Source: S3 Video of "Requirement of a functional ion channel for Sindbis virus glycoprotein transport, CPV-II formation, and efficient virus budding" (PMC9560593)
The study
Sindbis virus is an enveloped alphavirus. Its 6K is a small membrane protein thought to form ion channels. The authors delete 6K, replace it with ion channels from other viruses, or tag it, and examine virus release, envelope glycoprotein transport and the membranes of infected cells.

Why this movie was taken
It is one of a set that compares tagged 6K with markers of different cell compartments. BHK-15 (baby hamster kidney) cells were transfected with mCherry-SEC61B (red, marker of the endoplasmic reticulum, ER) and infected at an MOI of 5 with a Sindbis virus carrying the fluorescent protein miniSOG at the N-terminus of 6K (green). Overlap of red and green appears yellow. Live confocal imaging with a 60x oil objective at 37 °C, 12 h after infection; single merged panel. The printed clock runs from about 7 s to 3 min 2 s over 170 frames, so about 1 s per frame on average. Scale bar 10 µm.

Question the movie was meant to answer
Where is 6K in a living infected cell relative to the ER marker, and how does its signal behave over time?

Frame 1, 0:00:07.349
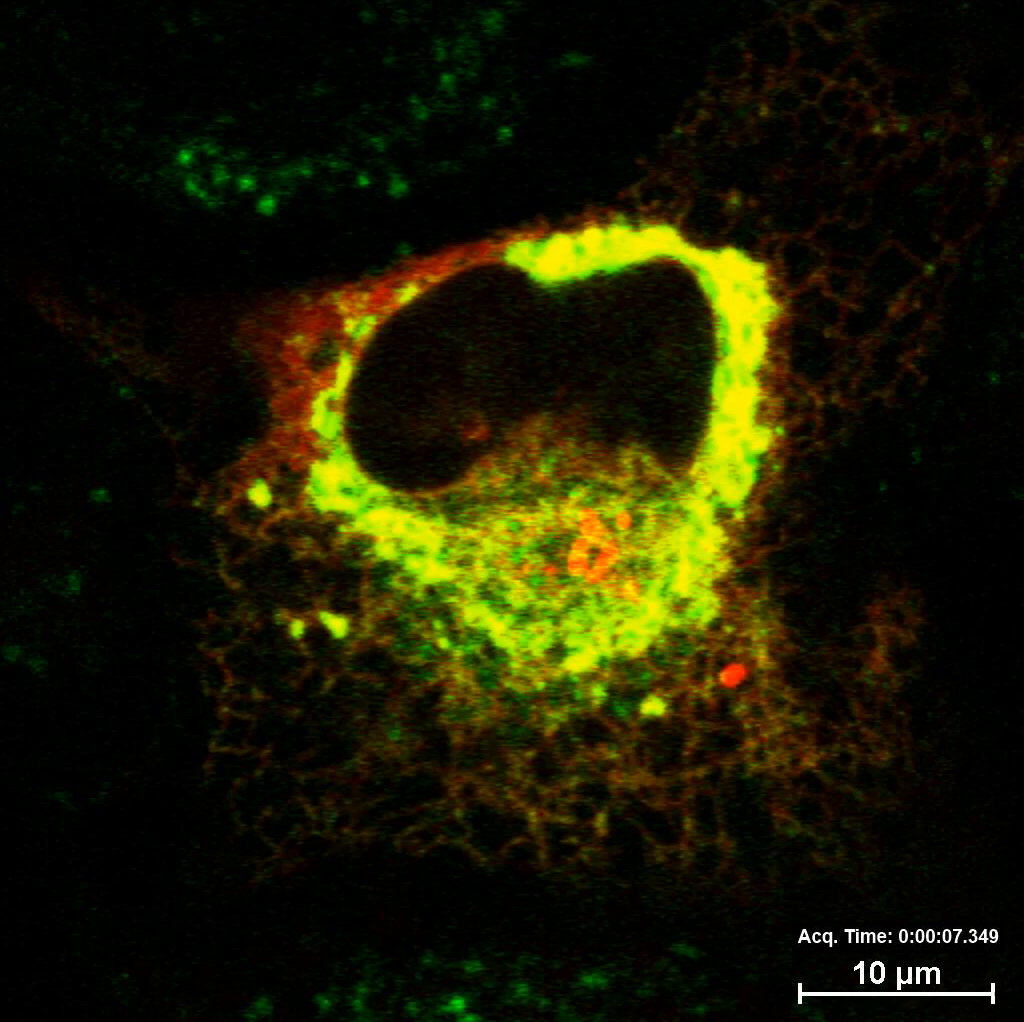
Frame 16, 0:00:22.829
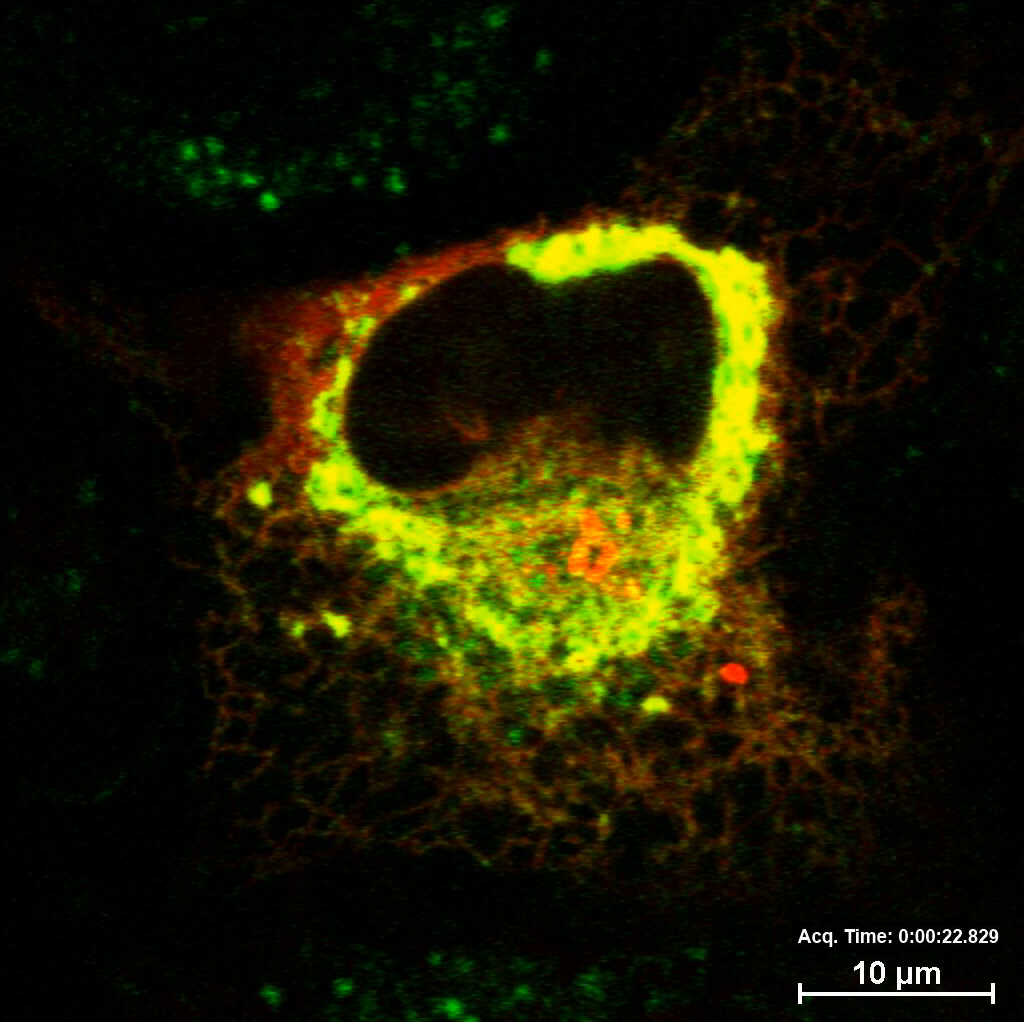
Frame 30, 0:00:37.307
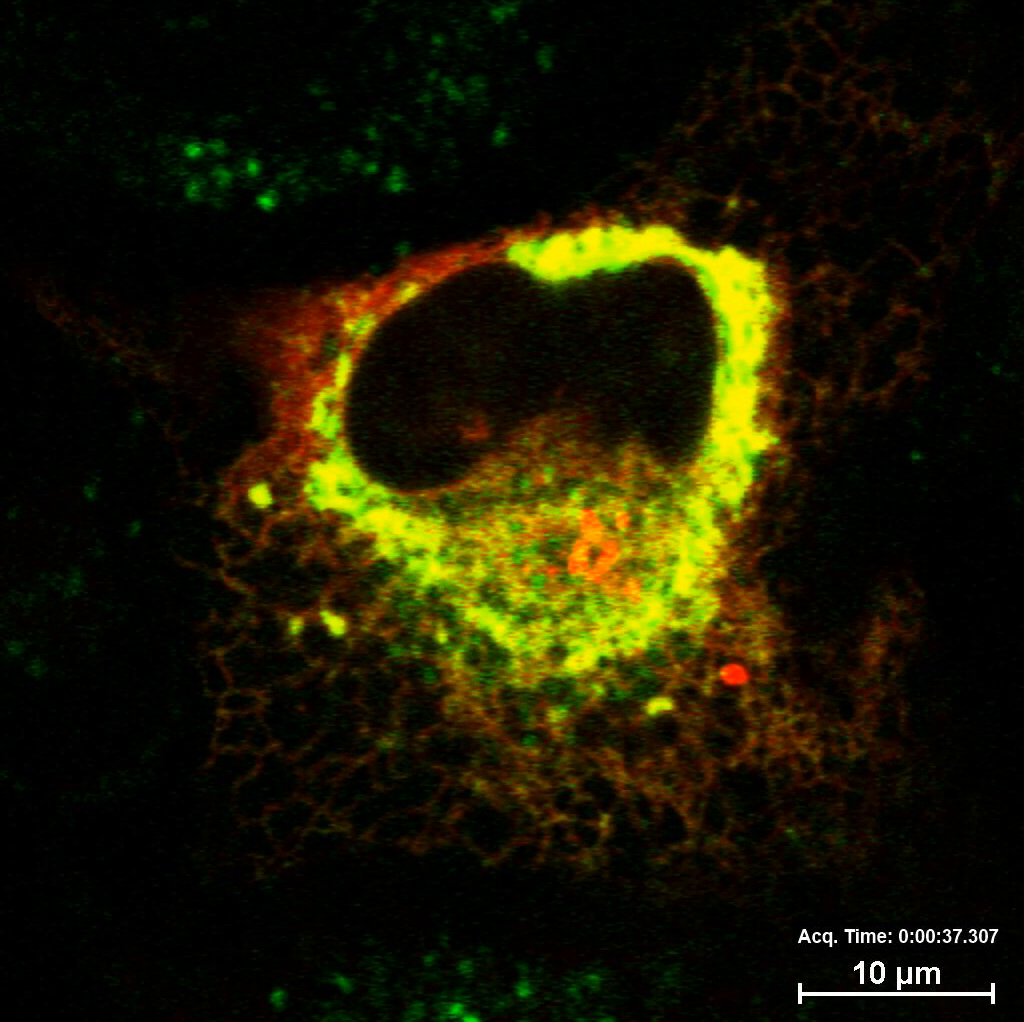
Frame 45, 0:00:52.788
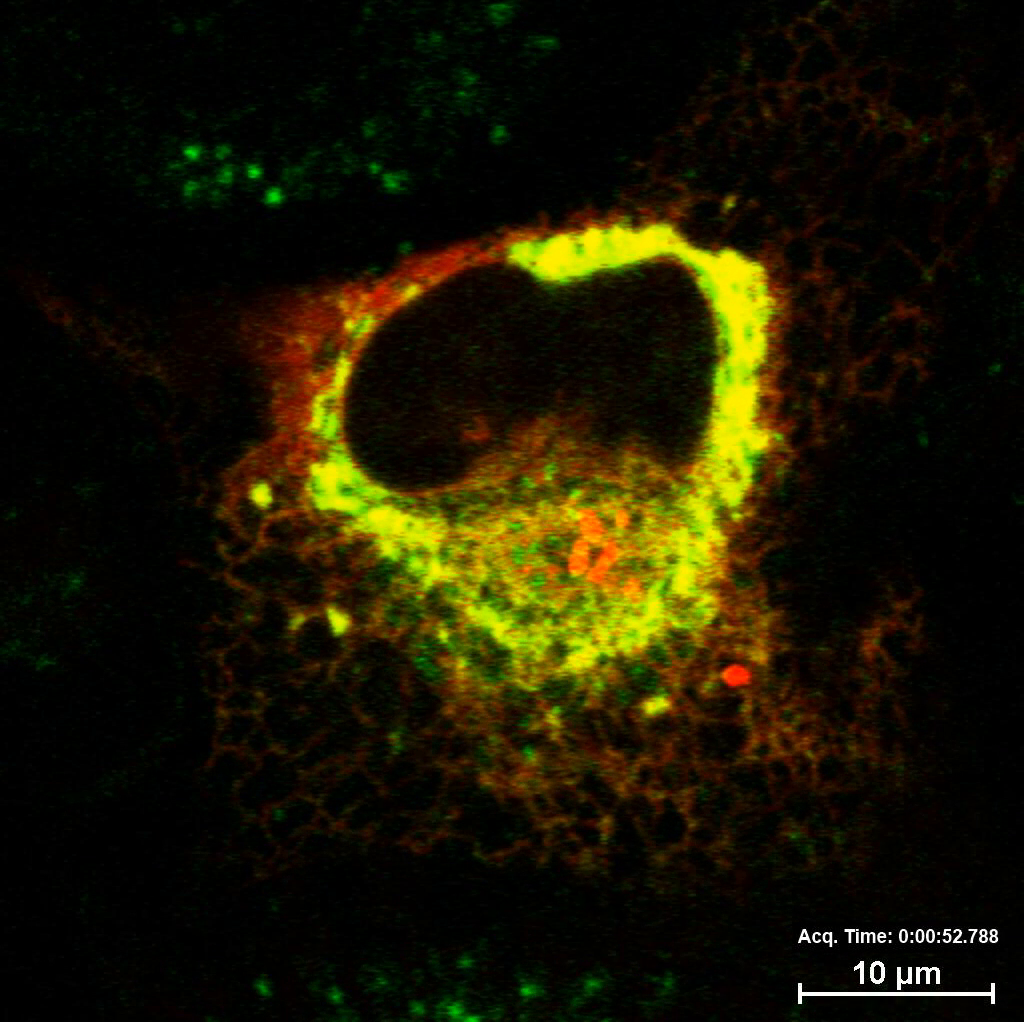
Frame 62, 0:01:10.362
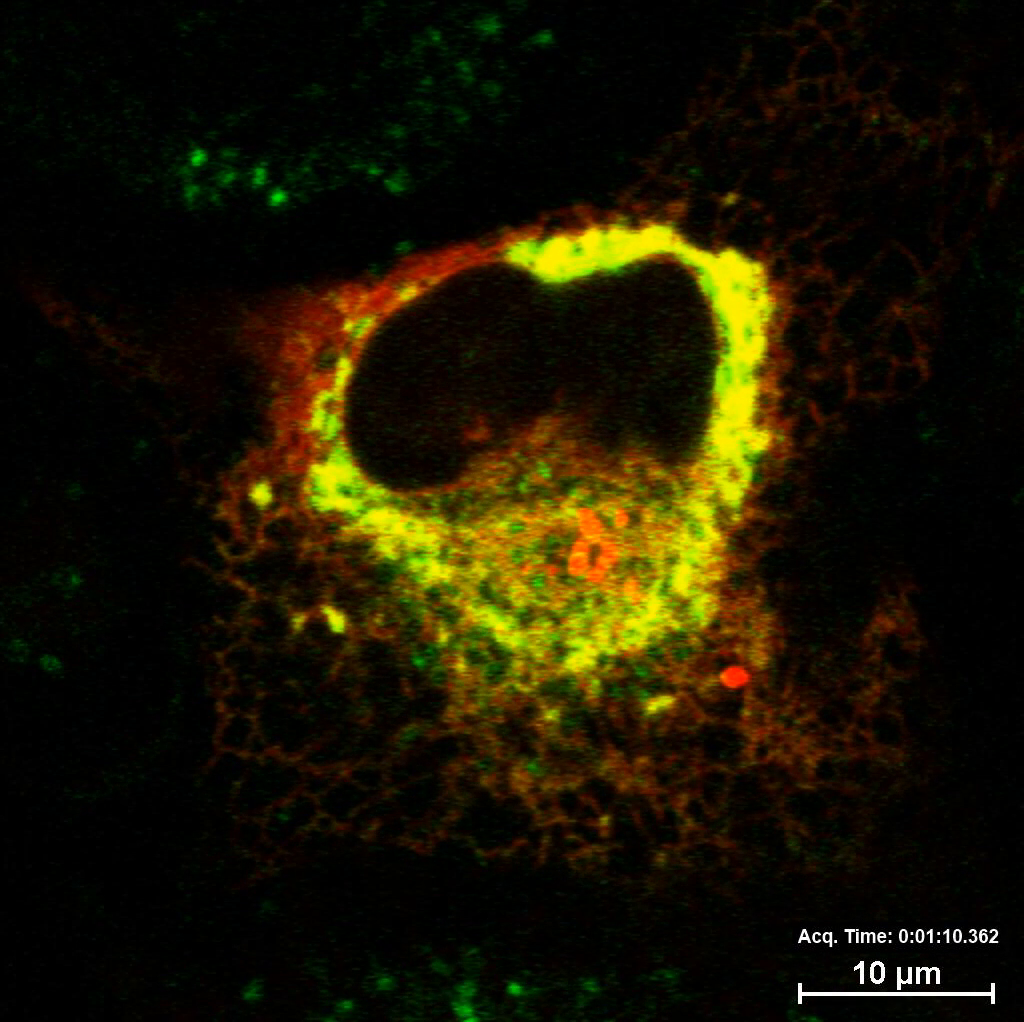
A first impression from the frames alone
Two miniSOG populations: ER signal halves while SEC61B-poor spots barely fade. Seen: the cup spots hold position from the first to the last frame and stand out more as the surrounding ER turns from 6K-dominant to SEC61B-dominant. My measurements in the notes gave about a 44-52% loss in ER and only about a tenth in neighbours' spots. Established: one fluorophore in one environment under the same light should bleach at similar fractional rates, and endogenous flavins or lipofuscin also give signal in this channel. Inference: the spots are (a) flavin-rich lysosomes that do not report 6K, (b) a compartment where miniSOG bleaches more slowly because of local oxygen, pH or packing, or (c) a 6K pool refilled during imaging. If (a) is right, much of the apparent post-ER 6K disappears, which changes the answer to the movie's question. Early near-saturation may hide some ER loss, so the true contrast could be larger.

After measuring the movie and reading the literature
Green spots next door outlast tagged-protein signal
In this one movie the green tag on a viral protein loses nearly half its light in three minutes across the labelled cell's main membrane network, while green spots in three neighbouring cells that lack that network signal lose only about 10-25%; whether those spots are the cells' own glow or real viral protein was not tested.

The test that would settle this, imaging mock-infected or untagged-virus cells at the same settings, is not available. What follows separates what fades slowly, which can be seen, from what it is, which cannot.

The labelled cell's ER behaves as one fading population. Unsaturated green falls to about 0.52 in three minutes, alike in dim and bright ER, while red SEC61B stays nearly constant and the field does not drift. This is ordinary miniSOG bleaching; the authors' response letter mentions it.

Spots in the three identifiable neighbouring cells keep 0.83, 0.90 and 0.77, against 0.44 and 0.46 for two ER regions measured the same way. The top neighbour, brightened, shows no green ER network. The simplest reading is that these cells make little 6K and their spots are endogenous flavin or lipofuscin glow. Several facts speak against it: an MOI of 5 predicts infected neighbours; the neighbour's diffuse haze fades equally slowly; and a fourth, ambiguous box at the right edge faded like ER.

The cup spots, the core of the original finding, are only weakly supported. Chosen on odd time bins and measured on even bins, 29 of 47 fade less than their surroundings (0.66 against 0.62, p=0.06); removing the ER share gives 0.74 [0.63-0.86]. Three clear spots, first picked by eye, give 0.76-0.85. Red-poor holes without green fade exactly like ER. Two other detectors found no significant difference. 'Barely fade' is too strong: the spots stand out more largely because the ER around them darkens.

The other movies do not give a clean repeat (0 of 4). In S6 only 3 of 11 E2-poor spots fade less than their ring, though green-rich points as a whole do (12 of 14), and one spot outside the cells fades as fast as ER. In S5 neighbour spots and labelled-cell green fade alike. In S7 vesicles carrying E2 keep 0.58 while diffuse green keeps 0.23, so genuine 6K vesicles may also fade slowly.

Fig 4, S3 Fig, the passages read and the letter do not report unequal fading. Telling probe from autofluorescence by bleaching rate is established. What is left is a caution for this movie: marker-poor green spots should not be counted as 6K without an untagged control. The conclusion that 6K is mainly in the ER stands. I put autofluorescence at about 60% for the three neighbours and 35% for the three clear cup spots.

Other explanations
(1) Same probe bleaching more slowly in another compartment (oxygen, pH, packing). For: in S7 vesicles positive for E2 keep 0.58 (unsaturated subset) and diffuse cytoplasmic green 0.23 over 6 min; the E2-poor network keeps 0.55; in S5 green in red-bright vesicles is near constant, 55.9->54.6. Against: needs neighbours with 6K in spots but none visible in ER; in S7 the masks were fixed on moving vesicles (red 164->197->164), and red bleed-through is not excluded in S5. Neighbours 20%, cup 30%.
(2) Refill by unbleached 6K. For: some cup spots are flat. Against: the whole field, donor ER included, is bleaching; no visible ER donor in the neighbours. Not tested (needs FLIP). About 3-5%.
(3) Virus or debris taken up by neighbours, real miniSOG in lysosomes. Not tested; neighbours about 12%.
(4) No real difference: ER blur and noise selection. For the cup: 2 of 3 detectors gave no significant difference and the third is borderline; about 30%. For the neighbours about 5%.
(5) Saturation hiding ER loss: present in the brightest ER (0.75), but the contrast holds in unsaturated ER.

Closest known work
Nearest, opened: PMC9373304, which separates probe from autofluorescence by bleaching rate (sterol probe much faster than worm gut granules) and two green probes in endocytic compartments; same principle, different probe and organism. Left as new: only unequal green fading in this 6K dataset. Also opened: PMC9560593 (source, no decay analysis); PMC6382843 (miniSOG photobleaches, FMN to lumichrome, five-fold fluorescence loss in 30 min in a crystal; no cells); PMC3071375 (miniSOG introduced; autofluorescence under glutaraldehyde obscured it in brain slices). Abstract only: PMC6271172 (pixel-wise bleach fitting with autofluorescence), PMC10624656 (lipofuscin puncta confound microglial imaging). No paper on alphavirus 6K bleaching was found in these searches.

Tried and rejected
Middle-frame selection of green-excess points: no spot/ring difference; contrast peaks in the selection window, so it picks noise and moving spots. Persistence map with local fit: no significant S3 difference; the three clear spots gave 1.25, 1.05, 0.78, noisy, and random positions gave amplitude 15 +/- 22. Max-following tracks merge neighbours; examples only. Split-sample selection kept as least biased. In S6 one spot at (519,296) stays vivid (0.75 vs 0.49) but its group does not differ. S4: last frame repeats the first clock and the corner-spot estimate rose 77->140 with rising background, not usable. S3 ER boxes used as positive control may contain some mobile spots.

